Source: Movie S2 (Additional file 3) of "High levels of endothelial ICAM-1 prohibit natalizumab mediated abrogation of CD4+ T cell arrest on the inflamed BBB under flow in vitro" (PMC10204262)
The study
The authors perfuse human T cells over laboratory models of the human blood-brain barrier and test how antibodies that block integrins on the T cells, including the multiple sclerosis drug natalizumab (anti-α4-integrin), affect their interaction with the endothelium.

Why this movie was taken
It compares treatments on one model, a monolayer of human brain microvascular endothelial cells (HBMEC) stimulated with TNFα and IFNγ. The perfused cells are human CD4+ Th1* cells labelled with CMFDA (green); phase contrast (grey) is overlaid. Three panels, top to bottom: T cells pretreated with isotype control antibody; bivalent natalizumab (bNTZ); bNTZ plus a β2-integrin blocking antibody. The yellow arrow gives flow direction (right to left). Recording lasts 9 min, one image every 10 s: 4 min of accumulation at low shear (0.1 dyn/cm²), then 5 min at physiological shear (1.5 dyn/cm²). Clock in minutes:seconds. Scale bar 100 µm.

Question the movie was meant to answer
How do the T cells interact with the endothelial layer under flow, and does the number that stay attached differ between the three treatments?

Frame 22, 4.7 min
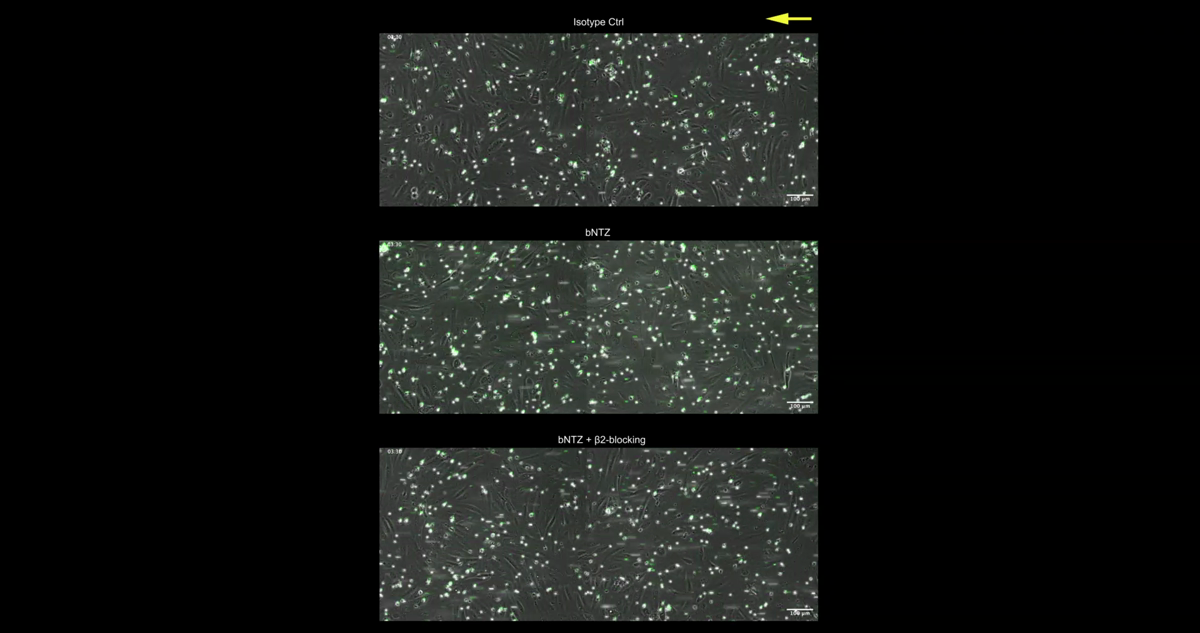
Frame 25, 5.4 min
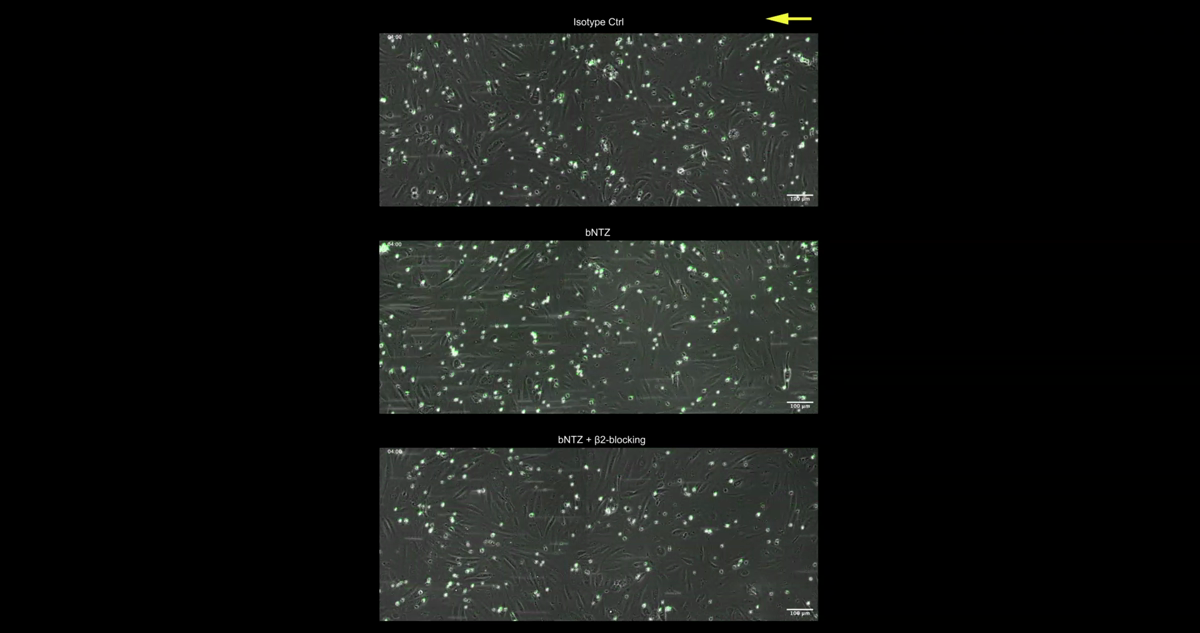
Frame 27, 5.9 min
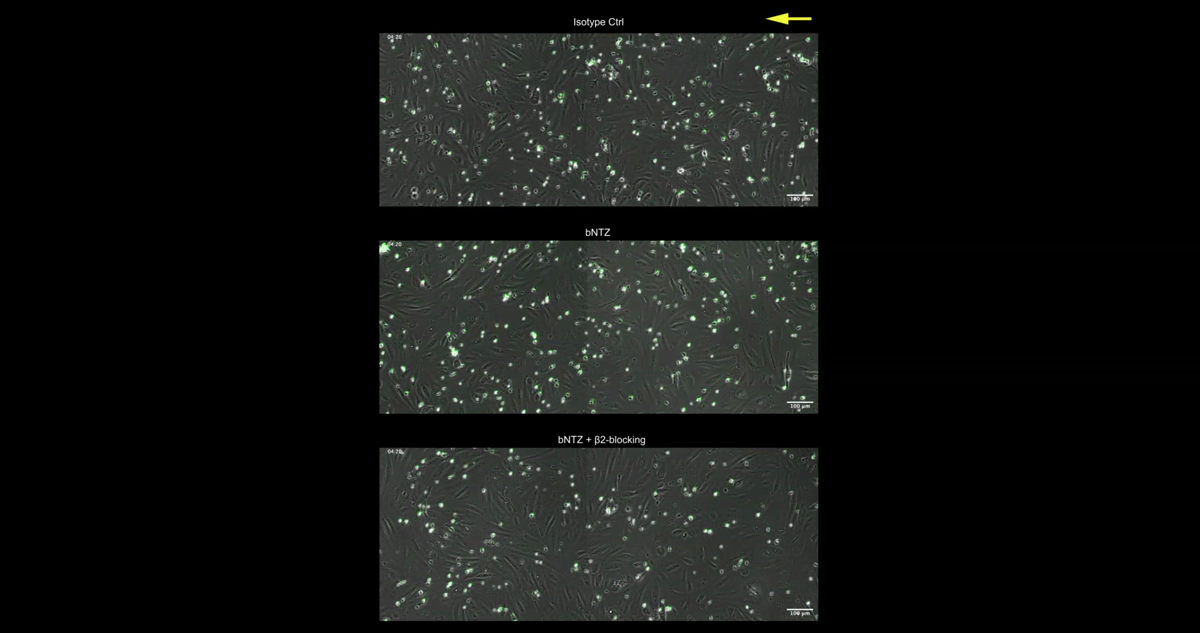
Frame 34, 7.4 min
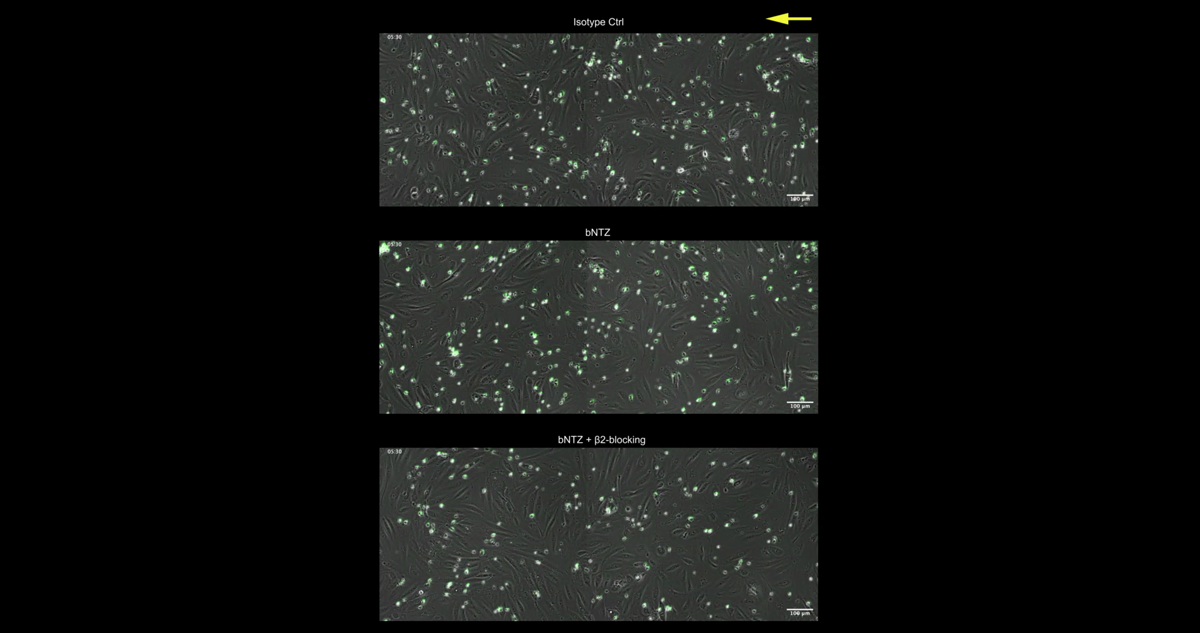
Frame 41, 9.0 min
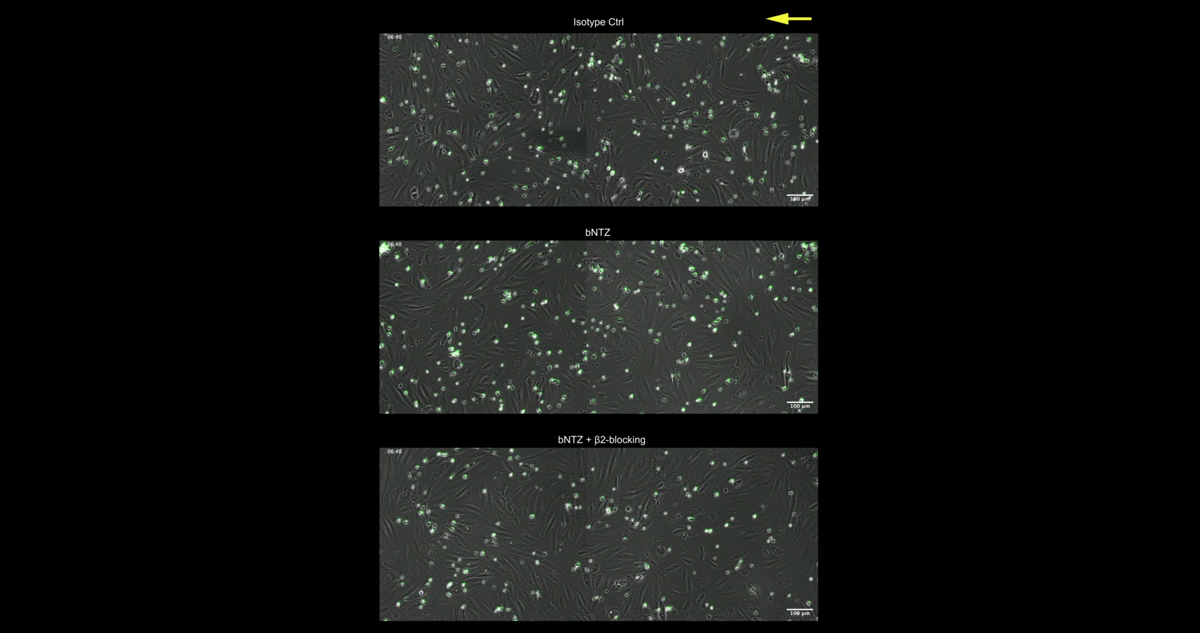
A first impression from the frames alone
T cells with α4 and β2 integrins both blocked hold, flatten and shift locally for minutes under the higher shear. Seen: after the passing layer clears at 4:00-4:10, a sparser doubly blocked population (about three fifths of the control in the notes' estimates) keeps its sites through 6:40, and many cells turn from phase-bright to ring-like. Established: α4β1 and LFA-1 are the main integrins for T cell arrest under flow, and LFA-1 drives spreading. Inference: HBMEC offer a further grip that bears load and permits flattening, or antibody blockade is incomplete. Flattening is more telling than persistence, because passive sticking would not obviously produce it.

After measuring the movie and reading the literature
T cells still hold after both integrins blocked
On one strongly inflamed layer of human brain endothelial cells, 135 of 167 T cells with both main adhesion integrins blocked stayed through nearly five minutes of flow and many shifted slightly, but as a group they did not measurably flatten; the paper plots the count without asking what holds them.

What is missing comes first: nothing here tests what holds the cells. There is no third blocker, no integrin-null T cell and no count of free integrin, and the behaviour below comes from one field.

T cells usually arrest on inflamed vessels with α4 and β2 integrins (established). The first reader saw many cells hold, flatten and shift under flow with both blocked. Two of the three claims survive.

They hold. At the shear step the doubly blocked field falls from about 373 detected cells to 167, then stays near 157, against 247 to 244 in the control. Tracking gives 135 of 167 still present at the end, against 191 of 247. They shift by a median of about 7 um, like control cells and well above jitter, with no bias along the flow.

They do not flatten as a group. Control and natalizumab-only cells dim over time, as spreading cells should; doubly blocked cells do not (red channel, free of dye: -0.6, against -4.4 and -4.3; p=0.003 and 0.009 between groups). Against a sharp contrast, 12 of 133 doubly blocked cells did dim strongly, not significantly fewer than the 23 of 164 under natalizumab alone. The visual impression probably comes from bright loose cells washing off, clearer background and a few real examples. So the reader's strongest argument for an active grip falls; movement is a weaker one.

Why do they hold? On pure ICAM-1 plus VCAM-1 the combined block is complete at a tenth of the natalizumab dose used here (Fig 6C). On HBMEC the residue grows with inflammation, about 10, 60, then 280 cells (Fig 3), which speaks against passive sticking. HBMEC are not richer in either ligand than BLEC, where blocking is almost complete, although BLEC received 30 ug/mL and HBMEC 1. I infer an inducible third grip at about 0.5; incomplete functional blockade on chemokine-bearing endothelium is close behind at 0.35. The strong hold is absent in the one other double-block endothelial movie (S1), so it is a claim about HBMEC only.

The source paper already plots the hold: Fig 3C shows two thirds of control arrest, equal to the movie. It reports the reduction and concedes that inflammation weakens blocking, yet summarises the double block as abrogating arrest. I found no discussion of the remainder or its behaviour, and no closer paper in a limited search. What is left as new is small: movement without group dimming. The decisive test is integrin-deficient T cells, or 30 ug/mL bNTZ, on HBMEC at the same cytokine dose.

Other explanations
INCOMPLETE FUNCTIONAL BLOCKADE on chemokine-presenting endothelium (newly exposed or high-affinity α4/β2), about 0.35. For: dose differs from BLEC; movement needs some receptor; authors say high inflammation reduced block efficacy. Against: tenfold dose margin in Fig 6C, stated saturation, HBMEC not richest in ligand, no group dimming.
PASSIVE OR DAMAGED-CELL STICKING, about 0.1. For: no group dimming, no directed crawling. Against: displacement like control cells, CMFDA intensity like isotype (median 14 and 13; 41% and 40% dim), cytokine dependence, 6 peaks left in S4.
EXPOSED MATRIX (for example fibronectin via another β1 integrin), about 0.05 alone. For: natalizumab-insensitive fibronectin binding; weaker HBMEC barrier. Against: resting HBMEC on the same coat hold about 10; EECM-BMEC on a fibronectin-containing coat hold about 40 (Fig 4A; coat). Retained cells are mildly clustered (251 pairs <20 px, random subsets 213±12), compatible with gaps or ligand-rich endothelial patches.
IMAGE ARTEFACT: excluded for hold and movement (no drift); likely explains much of the apparent bright-to-ring change, as loosely settled bright cells wash off and background contrast rises.
For the missing dimming only: reduced β2-driven spreading/diapedesis is the known-biology reading; a difference in focus or field between the three panels is not excluded, as each is one field.

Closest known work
Nearest, opened: PMC10204262, the source itself. Same: the retained count. Left as new: the retained cells' persistence by track, short movement, and lack of group dimming, in one field.
PMC6996191, opened in passages: related Th1*/BLEC work, largely static transmigration; no combined α4+β2 flow test in the passages returned; it cites Lyck 2016, whose title says ALCAM serves monocytes rather than T cells (not opened). PMC4888311, opened in passages: shear-resistant leukocyte adhesion on TNFα/IFNγ hCMEC/D3 framed as VLA-4/VCAM-1 and LFA-1/ICAM-1; no double-block residue in passages returned. Abstract openings only, not opened: PMC6106934 (MCAM and VLA-4 in T cell migration), PMC5372244 (miR-126 and firm adhesion), PMC7271195 (CX3CL1 as an adhesion molecule). Paywalled work was not searchable.

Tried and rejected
Position-only persistence (1.5-3 px) underestimates retention because cells move; tracks used instead. Dark-pixel fraction rejected as a flattening score because background changes too. Clustering is modest; nulls for f15-f23 are meaningless (sampled from nearly the same set). Accumulation-phase dwell is unreliable in crowded frames. Upstream crawling not seen in any panel; bNTZ cells drift slightly downstream (p=0.006, uncorrected), unlike the upstream bias the paper reports on ICAM-1. The first phase-only script gave no output; a faster version succeeded. Tests are uncorrected for multiplicity and treat cells in one field as independent. Other-movie counts use one threshold, include static marks, and one S4 frame gave a stray 46 (ICAM-1, β2 block, f28); only coarse ratios are used.

